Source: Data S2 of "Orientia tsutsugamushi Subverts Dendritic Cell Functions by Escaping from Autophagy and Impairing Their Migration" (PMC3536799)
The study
The authors infect mouse bone marrow-derived dendritic cells with O. tsutsugamushi, the intracellular bacterium that causes scrub typhus, and test activation, autophagy and migration, comparing them with unstimulated and LPS-stimulated cells.

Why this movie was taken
It is the LPS condition of a 3D chemotaxis assay; no bacteria are present. Dendritic cells grown from Rag2 knock-out mouse marrow were treated with LPS (0.5 µg/ml, 20 h), mixed into collagen (1.5 mg/ml) and cast in a channel slide. Collagen mixture with the chemokine CCL19 (1.2 µg/ml) was cast on the opposite side. Companion movies show unstimulated cells and cells given live bacteria, UV-inactivated bacteria, or live bacteria plus LPS. Single panel, greyscale transmitted light on a confocal microscope, with no fluorescent marker. Cells were tracked at 2 min per frame for 4 h; many movie frames are repeats. No clock, scale bar or labels. The CCL19 side is not marked; it is probably the top, which is nearly cell-free at the start.

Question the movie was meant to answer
How do LPS-treated dendritic cells behave in a collagen matrix with a CCL19 gradient?

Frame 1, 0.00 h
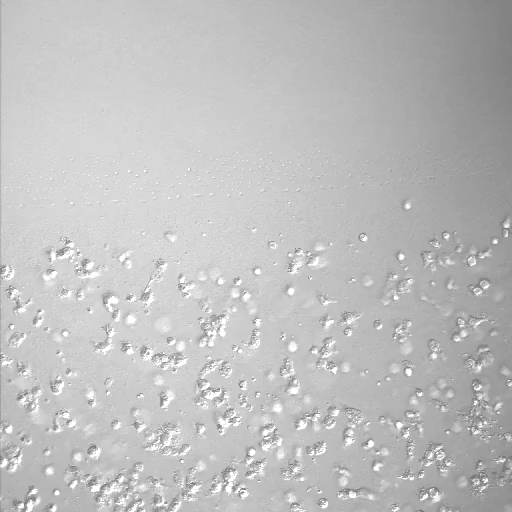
These are dendritic cells grown from mouse marrow and matured with LPS, which signals through TLR4. In other work this maturation raises CCR7, the receptor for CCL19, and switches the cells from sampling antigen to travelling toward lymph nodes. The Rag2 knock-out marrow cannot supply mature T or B cells. In collagen, dendritic cells typically move like amoebae: actin pushes the front between fibres while myosin II contraction squeezes the nucleus and rear through, with little need for integrin grip. CCL19 diffusing from the opposite gel should bias this movement, so the assay asks whether matured cells crawl and whether they do so up the gradient. CCR7 itself is not visualised.

At the start, the cells are still confined to their own gel, with a ragged leading margin and almost none in the collagen beyond, probably the CCL19 side. Many sit in clumps, as mature dendritic cells often do, which may slow their release. Single cells are mostly rounded, but some have irregular, ruffled outlines, and a thin strand links two bodies near the margin, suggesting that some are already protrusive. Blurred cells lie at other depths, confirming a three-dimensional population. One frame cannot show motility, direction or whether the gradient has formed.

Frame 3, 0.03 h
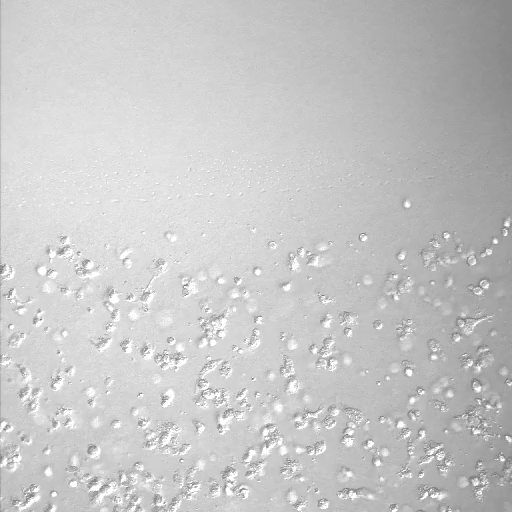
Within about two minutes, many of the matured dendritic cells have reshaped their surfaces, so their actin machinery is already active, although the population has not yet advanced. On the right of the gel, a cell that carried a modest process has broadened and now sends a long, ragged arm obliquely toward the cell-free collagen. A nearby compact group has opened into a star of short projections, and another cell deeper in the gel has put out a branched process. Actin turnover is probably driving these extensions, while myosin II retracts those that find no path between fibres.

Projections point in several directions, so this may be exploratory probing rather than a response to CCL19. Smooth, round single cells, including several at the margin, have stayed in place, which argues against drift of the gel and shows that activity is uneven. The strand between two bodies has become thinner while their spacing holds, so it is probably a stretched cell process.

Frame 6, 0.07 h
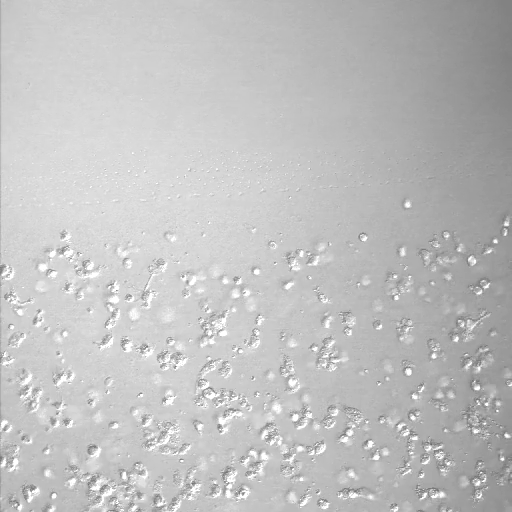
The matured dendritic cells are cycling between protrusion and retraction, and some are now shifting position, but the population has not yet polarised toward the cell-free gel. The star-shaped group on the right has drawn in most of its projections within two minutes, and a cell deeper in the gel has lost its branched process. Elsewhere, a cell on the lower left has become spiky and branched. Such quick reversal suits actin-driven probing checked by myosin II contraction.

Near the margin, a compact group has separated into two bodies, while deeper in the gel a small cell now sits against a neighbouring cluster. Contacts therefore seem to be changeable, though movement in depth could contribute. The strand persists and looks slightly thicker as its end bodies reshape, supporting a cell process but weakening my suggestion that it was stretching thin.

One cell at the left margin has shifted slightly forward, but round neighbours remain in place, so CCL19 guidance is still unproven.

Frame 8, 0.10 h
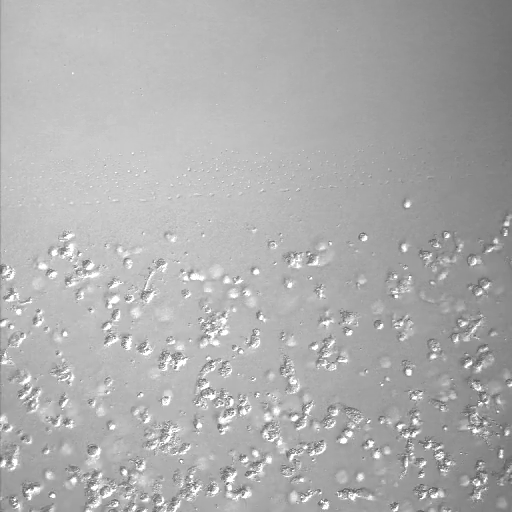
The matured dendritic cells keep remodelling their surfaces, and some are loosening from their neighbours, but they have not begun a collective advance. The branched cell on the lower left has pulled in its spikes and become compact, and another cell below the strand has lost its leftward process. The long arm on the right has become shorter and less distinct. Retraction this fast probably reflects actin disassembly with myosin II contraction. A clump on the left has meanwhile become more ruffled, so neighbouring cells are out of phase.

The strand, straight before, now bows between its two end bodies. A flexible cell process that has lost tension would do this. Fine threads fanning from its lower body have disappeared; they were probably filopodia or retraction fibres.

An elongated body below the strand now appears as two, probably a pair of cells separating or shifting in depth. Several round margin cells remain in place, so neither uniform motility nor attraction to CCL19 is evident yet.

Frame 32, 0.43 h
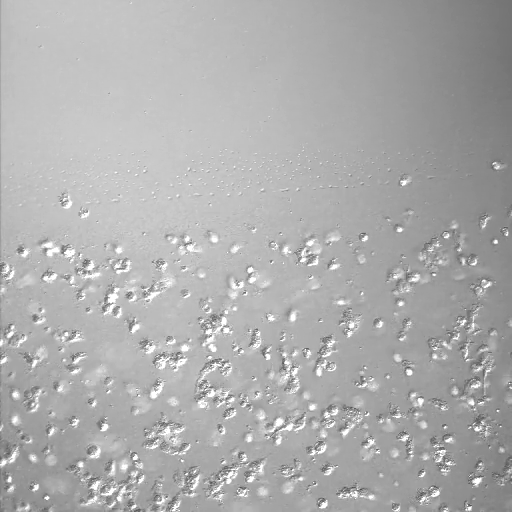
A subset of the matured dendritic cells has switched from probing to directional crawling toward the cell-free gel, the first evidence consistent with CCL19 guidance. On the left, one cell left the margin and crossed most of the gap in a quick burst, with a second following. A runner on the right advanced even further, while the lone cell ahead of the margin paused, jumped, then stopped. All three slowed near the speckled band, possibly a gel interface that resists entry, though pausing is also common in amoeboid migration.

Deeper on the left, a loose spiky group drew together and moved more steadily, roughly one and a half cell widths toward the margin. Cells that stay polarised, with actin pushing the front and myosin II contracting the rear, would gain ground in this way. Round neighbours and the hooked clump stayed put, so drift cannot explain this. From these frames alone, outward spread from a crowded gel remains an alternative.

The strand has gone. It came free of the upper cell by about 0.17 h, then folded back and shortened into the lower cell, so it was probably a process of that lower cell whose far attachment failed. The lower cell meanwhile sent out a new arm obliquely past its former partner, which stayed round.

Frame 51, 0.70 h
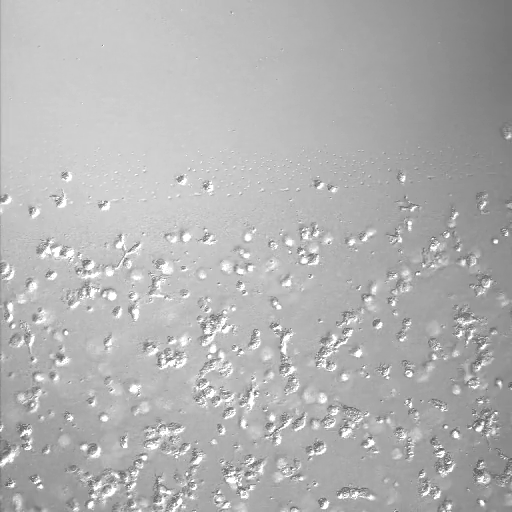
Recruitment has spread along the whole margin: the cells ahead of it have risen from about four to about a dozen, so directional crawling is no longer limited to a few runners. One pair near the middle crossed the gap, and another pair to its right followed soon after. Both stalled at the edge of the speckled band, strengthening the idea of a gel interface that resists entry.

The barrier is passable. On the left, the apparent follower worked slowly into the band, overtaking the former leader, which stayed behind and sprouted projections. The far-right runner edged forward, then jumped beyond the band.

Several cells are now strongly elongated or forked. One crawler ahead of the right margin changed from a rod to a branched shape, probably testing alternative paths between fibres. Deeper on the left, a cell's thin tail ends at a fixed point, suggesting a rear that myosin II has not freed.

The hooked clump remains in place. Consistent forward movement fits CCL19 guidance, but crowd-driven spreading is not excluded.

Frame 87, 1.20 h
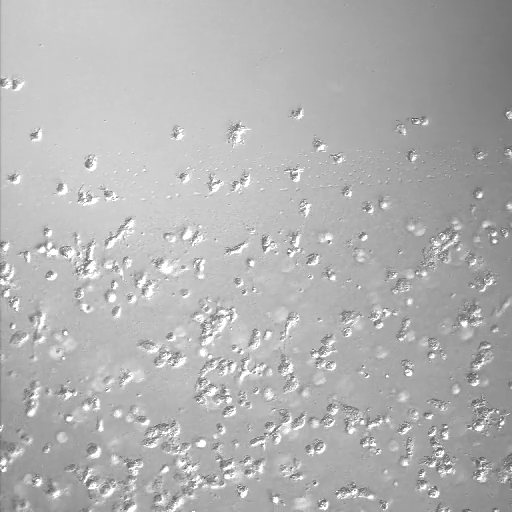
The interface now delays the matured dendritic cells more than it stops them. About thirty are ahead of the margin, up from about a dozen, and roughly ten have passed the speckled band where only one had before. The two pairs that stalled there have each split: in each, one cell worked slowly through and is now well beyond, while its partner is still inside the band. Partners that arrived together should meet similar chemokine, so the gaps each front finds, or the state of the cell, probably set the delay.

Contact and crossing are not opposed. In the last few minutes several cells within the middle of the band gathered, and a star-shaped group with many projections climbed out of them and cleared it together.

Past the band, speeds differ. A cell entering at the left edge made one fast burst, then climbed steadily and left the field at the top. Another climbed behind it, while a third crossed and then stalled.

Isolated cells advancing far from the crowd favour CCL19 guidance over crowding, though persistent spread into empty gel is still possible. The hooked clump reshapes but stays put, and the tailed cell deeper on the left remains close to its anchor, so contacts or trapping probably hold some cells back.

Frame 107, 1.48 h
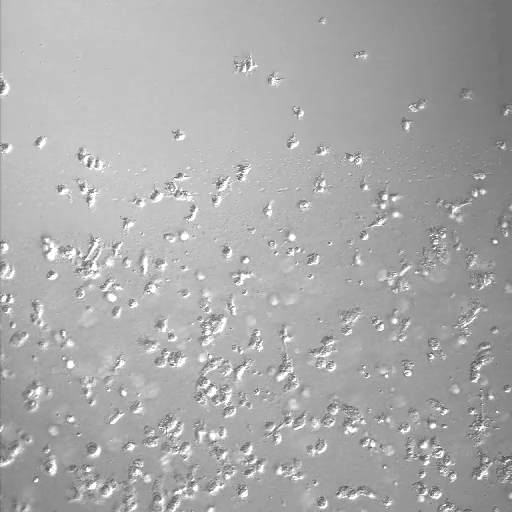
The matured dendritic cells that have cleared the interface now crawl deep into the collagen, but not all keep going. About fifteen are beyond the band, up from roughly ten. The star-shaped group surged forward, mostly between 1.30 and 1.34 h, and by 1.48 h had shed a separate cell, so its contacts are reversible.

Two neighbours to its right, sharing nearly the same position, diverged: one climbed steadily and obliquely, while the other advanced slightly and stalled. Local chemokine should be similar for both, so CCR7 level, cell state or nearby fibres probably differ. Two other cells beyond the band hardly moved. A small cell that came into focus ahead of everyone also climbed, then slowed.

Supply from behind continues. A column stretched out of a clump above the hooked one, then separated into two cells, probably freed as traction overcame adhesion. Deeper in the gel, another cell remains tethered by a long thin tail and has recoiled slightly. Sustained forward runs by separated cells further favour CCL19 guidance.

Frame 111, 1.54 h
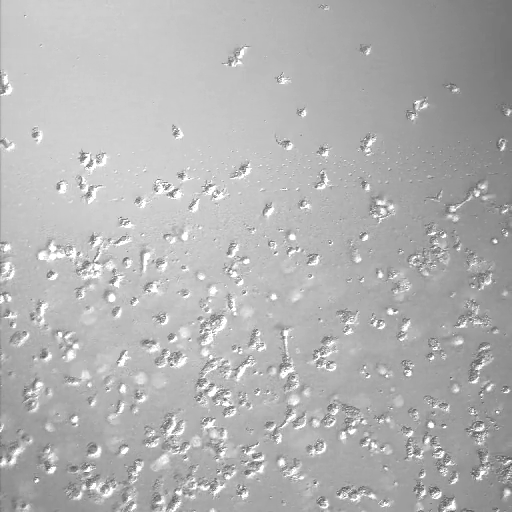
The matured dendritic cells beyond the interface are still advancing, but over these four minutes much of their effort goes into steering, regrouping and reshaping. The foremost cell barely moved, then surged almost to the top of the field, while a runner to its right crept forward steadily. The cell shed by the star-shaped group drifted sideways, and a neighbour near the band slid back slightly while extending a curved process forward. Any CCL19 guidance is therefore a bias on a wandering path.

Contacts keep changing: the star-shaped group loosened, then realigned as a slanting chain, and on the right a trailing cell caught up with the one ahead. Another cell climbed clear of the band.

Deeper on the right, a cell lost its long forward-pointing process within two minutes and became compact without advancing, so probably its attachment failed and the process retracted. The central tethered cell remains attached, and the hooked clump stays put.

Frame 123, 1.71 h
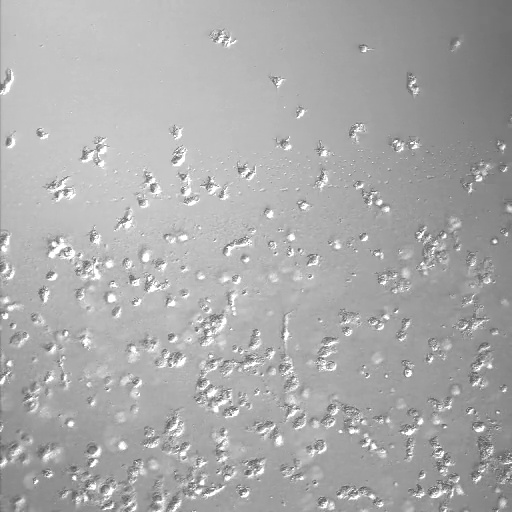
The matured dendritic cells keep feeding the advance by breaking out of clumps and freeing their rears, while progress beyond the interface remains uneven. On the right, a compact cluster below the speckled band loosened, then sent some members up through it in about six minutes, ending as two bodies side by side. A crossing this fast suggests that the barrier is patchy.

To their right, a stretched cell advanced with a curved trailing process, which vanished in the last two minutes. A stalk joining a left-hand cell to its clump vanished in the same step. Myosin II contraction probably overcame adhesion in both. The central tethered cell is still attached, but its front has crept steadily forward, drawing it thinner.

The foremost cell left at the top, and a runner on the right climbed steadily before slowing. Three nearby cells barely moved, and the star-shaped group gained little while turning. This still fits biased wandering toward CCL19, not uniform attraction.

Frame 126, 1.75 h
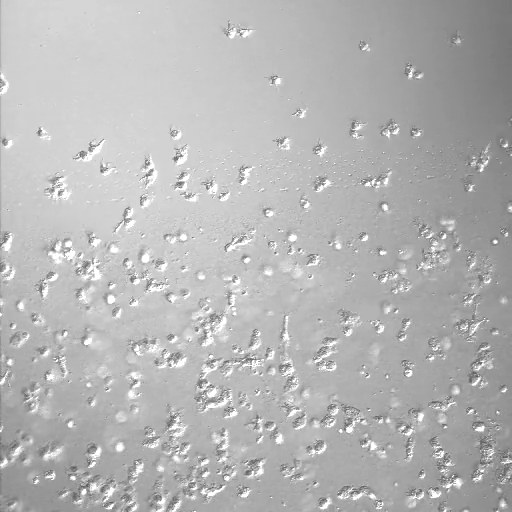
Matured dendritic cells beyond the interface are separating while still advancing, so their progress does not depend on staying together. The star-shaped group has resolved into two spiky bodies with a clear gap between them and only a small forward gain. To its right, a vertically stacked pair climbed about one cell width and now lies side by side. Two neighbours just past the band advanced similarly but moved apart. A shared forward bias with sideways divergence fits CCL19 guidance on paths set locally by fibres.

Within the band, a loose group on the right drew into a slanting, spiky chain and moved forward, leaving one round cell behind. On the left, a trio split: two cells aligned obliquely while the third slipped back slightly.

Deeper in the gel, the central tethered cell lost its hooked tip and recoiled a little, probably a failed probe. A beaded, stretched cell on the left shortened and thickened, probably through myosin II contraction. The hooked clump held its place.

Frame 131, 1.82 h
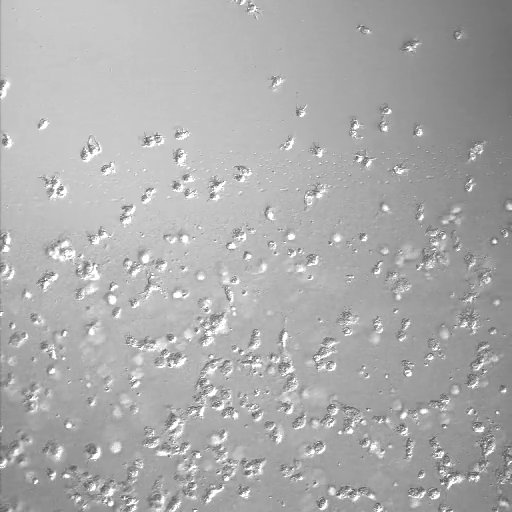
Matured dendritic cells beyond the interface are still running forward, mostly in short bursts, while neighbours pair and part. The foremost pair closed up into a column within two minutes and is now leaving the field. A pair to its right drew into one spiky mass while climbing about two cell widths, so regrouping does not halt advance. Two single cells between them barely moved, though one extended a fine forward thread. At the band, a left-hand pair advanced mainly in the last two minutes, and the slanting chain on the right split into two advancing parts.

Probing continues behind: one cell or small group opened into three long arms, while the right-hand clump with a thin forward arm retracted it into a rosette. The central tethered cell's front has narrowed to a faint thread, probably a failing attachment.

The hooked clump is now loosening, its lower corner stretching toward a neighbouring clump. Its cells were therefore probably held by reversible contacts rather than being immotile. A cell is also climbing out of the right-hand cluster.

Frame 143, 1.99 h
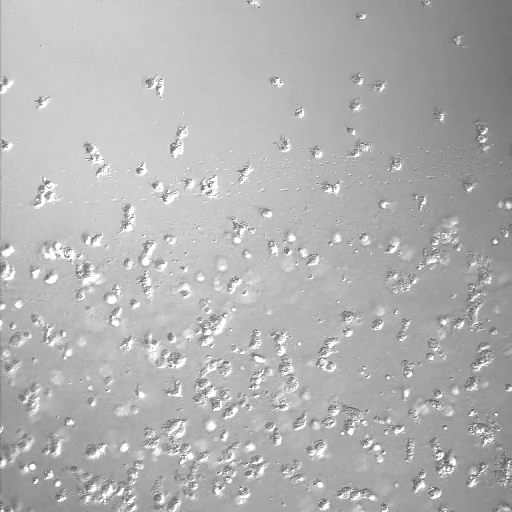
The matured dendritic cells are still streaming forward, but runs and stalls coexist at the same distance from the interface. Beyond the speckled band, a left-hand pair climbed about four cell widths in ten minutes, tumbling as it went. Two cells close to its right merely drew into a column. The spiky mass on the right climbed and veered sideways as it reached the top, and a pair below it rose together and then split apart. Two nearby single cells still barely moved. Since neighbours should sense similar CCL19, local fibres or cell state probably set these differences.

Cells behind are freeing themselves. The three-armed cell drew its arms into one long body aligned with the advance, then in the last two minutes shortened and lost contact with the round cell at its rear, probably through myosin II contraction. The stretched corner of the hooked clump broke, leaving a separate spiky cell in the gap, which supports reversible contacts. On the right, the rosette lengthened into a forward-pointing column. The tethered cell's faint thread has gone.

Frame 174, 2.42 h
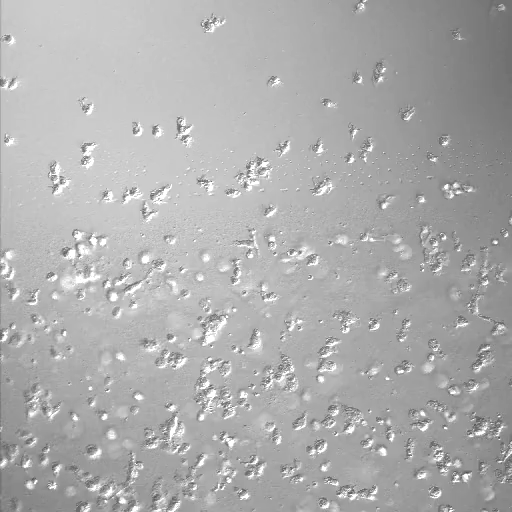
The matured dendritic cells are still being released in batches and moving forward, but neither running nor stalling is a fixed state. The left-hand pair that had been climbing fast kept going until about 2.21 h, then hardly advanced for the next 13 minutes near the top of the field. By contrast, a single cell at the far left climbed steadily and obliquely throughout, while the pair below the fast one gained little. Loss of front-rear polarity, dense fibres or local CCL19 sensing could each cause such pauses.

The interface has also become a place of regrouping. On its left, a trio and nearby cells drew into a rosette by 2.28 h, then spread into a column and a separate pair. Near the middle, a loose row gathered into a spiky cluster. On the right, several cells broke from the bright clump around 2.21 h and moved through, and another group now occupies the band.

Deeper on the right, a long thin strand now links a stretched column to a round cell, probably a trailing tail or shared contact that has not released. The hooked clump persists.

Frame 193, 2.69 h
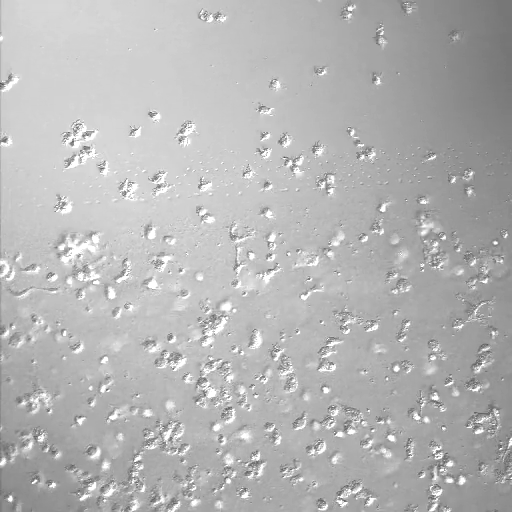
The matured dendritic cells still gain ground as a population, but contact with neighbours can now override forward movement. On the left beyond the band, a cell slipped back about two cell widths by 2.55 h and joined others climbing from below, forming a ragged cluster that trapped or attracted its members. Adhesion is the simplest cause. In other work, CCR7 also carries CCL19 into the cell (PMC9101108), so mature dendritic cells might distort the gradient locally.

The middle spiky cluster did the opposite, but not as one lasting unit: by about 2.5 h it had loosened into several cells, these met others just ahead and regathered slightly higher by 2.52 h, and after 2.64 h they broke apart again, one ending well ahead. Membership therefore turns over within minutes while cells from the group still make progress. On the right, a single cell climbed about eight cell widths to the top, while the long-stalled pair barely advanced.

Behind the interface, the long stretched left-hand cell shortened after 2.55 h, probably through myosin II contraction. A forked cell near the margin now trails a thin stalk, and the right-hand strand has been replaced by a branched fan of processes. The hooked clump persists.

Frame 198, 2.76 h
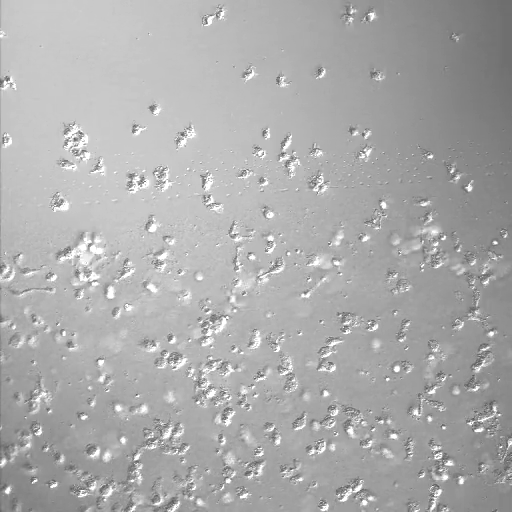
Matured dendritic cells in the upper gel are still advancing over these four minutes, but each cell's progress depends on how firmly it is polarised and which neighbours it touches. In the middle beyond the band, a single cell ran obliquely forward about three cell widths, fastest after 2.71 h, and overtook a neighbour that slipped back and sideways before recovering. With CCL19 probably similar for both, the difference suggests transient loss of polarity or an obstructing fibre. On the right, another cell climbed to the top of the field.

The left-hand ragged cluster closed into one mass by 2.71 h, then became a compact column and left an elongated cell behind, so its adhesion is reversible. At the band, two groups touched and separated again, while a pair from below caught up with an upright cell.

Deeper on the right, the branched fan has drawn into a forward-pointing trunk, probably consolidating several probes into one. The stretched cell near the forked one now carries its body forward over a thin rear tail, a clearer front-rear polarity. The hooked clump persists.

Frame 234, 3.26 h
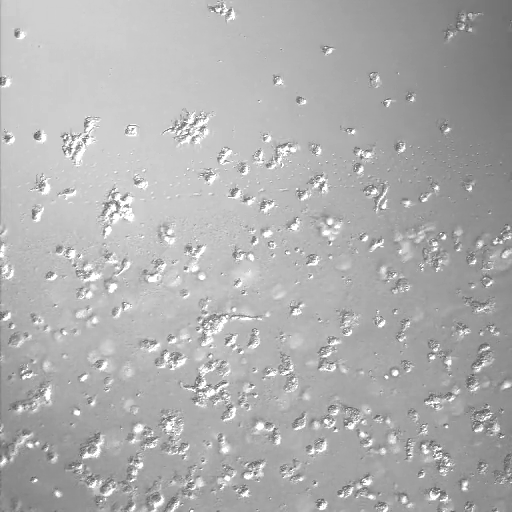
The matured dendritic cells are increasingly advancing in clusters, so adhesion does not always stall them. Left of the middle, groups that had regrouped at the band merged by about 3.09 h into a large rosette, which then climbed roughly three cell widths in ten minutes while staying together. A star-shaped group at the upper right, already far ahead, climbed about two cell widths in the same ten minutes and is nearing the top. In the same period the left-hand ragged column changed shape repeatedly but barely advanced. Clusters therefore differ, perhaps in how well their members' protrusions are aligned.

Clustering is not required for progress: a single cell between the column and the rosette climbed about eight cell widths from 2.76 h and left at the top by about 3.2 h.

Behind the interface, the left-hand bright clump held its place until about 3.09 h, then left as a spiky group and came into focus, leaving several cells behind. This suggests that it moved in depth as well as forward.

The clump above the hooked one put out a long thin arm sideways within the last five minutes, either a probe or a tether. On the right, the forward-pointing trunk has been replaced by a low ragged mass, so that polarity did not last. The hooked clump persists.

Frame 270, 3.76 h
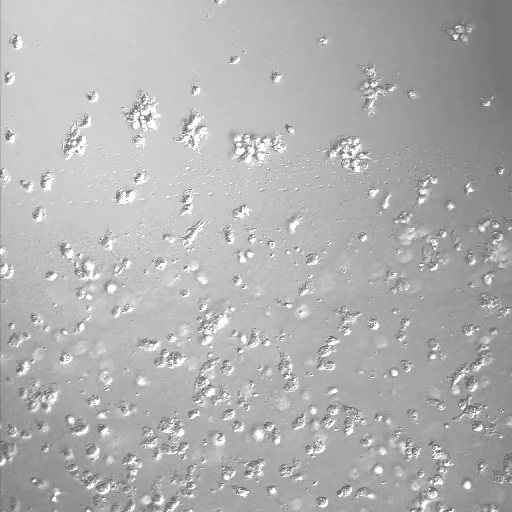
The matured dendritic cells are pooling into multicellular clusters around the interface, which now carry much of the advance. Scattered cells at the band, joined by others rising into focus from the gel below, formed two loose groups by 3.43 h, fused into a rosette by 3.51 h, then climbed about two cell widths while absorbing a string of cells to their right. A bright clump just behind the interface to the right, out of focus until then, moved up from 3.4 h, came into focus in the band by about 3.5 h and went on obliquely. Clusters therefore arise both by gathering at the band and by clumps leaving the original gel. A smaller one beyond it sped up after 3.68 h. Adhesion, perhaps LFA-1 with ICAM-1, could hold them together, with shared CCL19 guidance or mutual attraction drawing them in.

Joining a cluster does not fix its speed. The spiky group from the left clump climbed about seven cell widths, while the earlier rosette stalled and became smaller, and the upper-right star and left-hand column barely progressed.

Deeper in the gel, the long sideways arm was gone by 3.34 h, replaced by a shorter oblique projection, so it was probably a transient probe or a released tether. The core of the hooked clump still has the outline it had at the start, although single cells at its edge come and go, so its core members are trapped or inactive.

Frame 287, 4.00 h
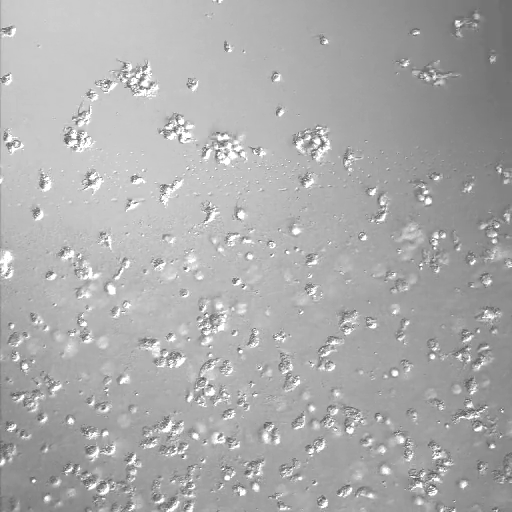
By the end of the assay, the matured dendritic cell clusters are still motile, but much of their movement has turned sideways. The two large clusters just beyond the band shifted about two to three cell widths leftward with little or no climb, while several single cells nearby held position, so this is not gel drift. The smaller cluster to their right climbed and rounded up until about 3.85 h, then slid back by a cell width or more while veering to the opposite side, and ended stretched sideways. Clusters moving in opposite directions point to local causes, such as CCL19 uptake or attraction between cells, although a flattening gradient could add to this.

Forward movement has not ended. The spiky cluster climbed about three cell widths, mostly between 3.79 and 3.89 h. A short chain of cells now spans much of the gap between it and the stalled left column. Just below the band, a cell stayed stretched until about 3.93 h, then shortened while advancing, probably as myosin II pulled in its rear.

The hooked clump stays put. Overall, LPS-treated cells advanced persistently but unevenly, consistent with CCL19 guidance; showing that it requires CCL19 would need a no-chemokine control.

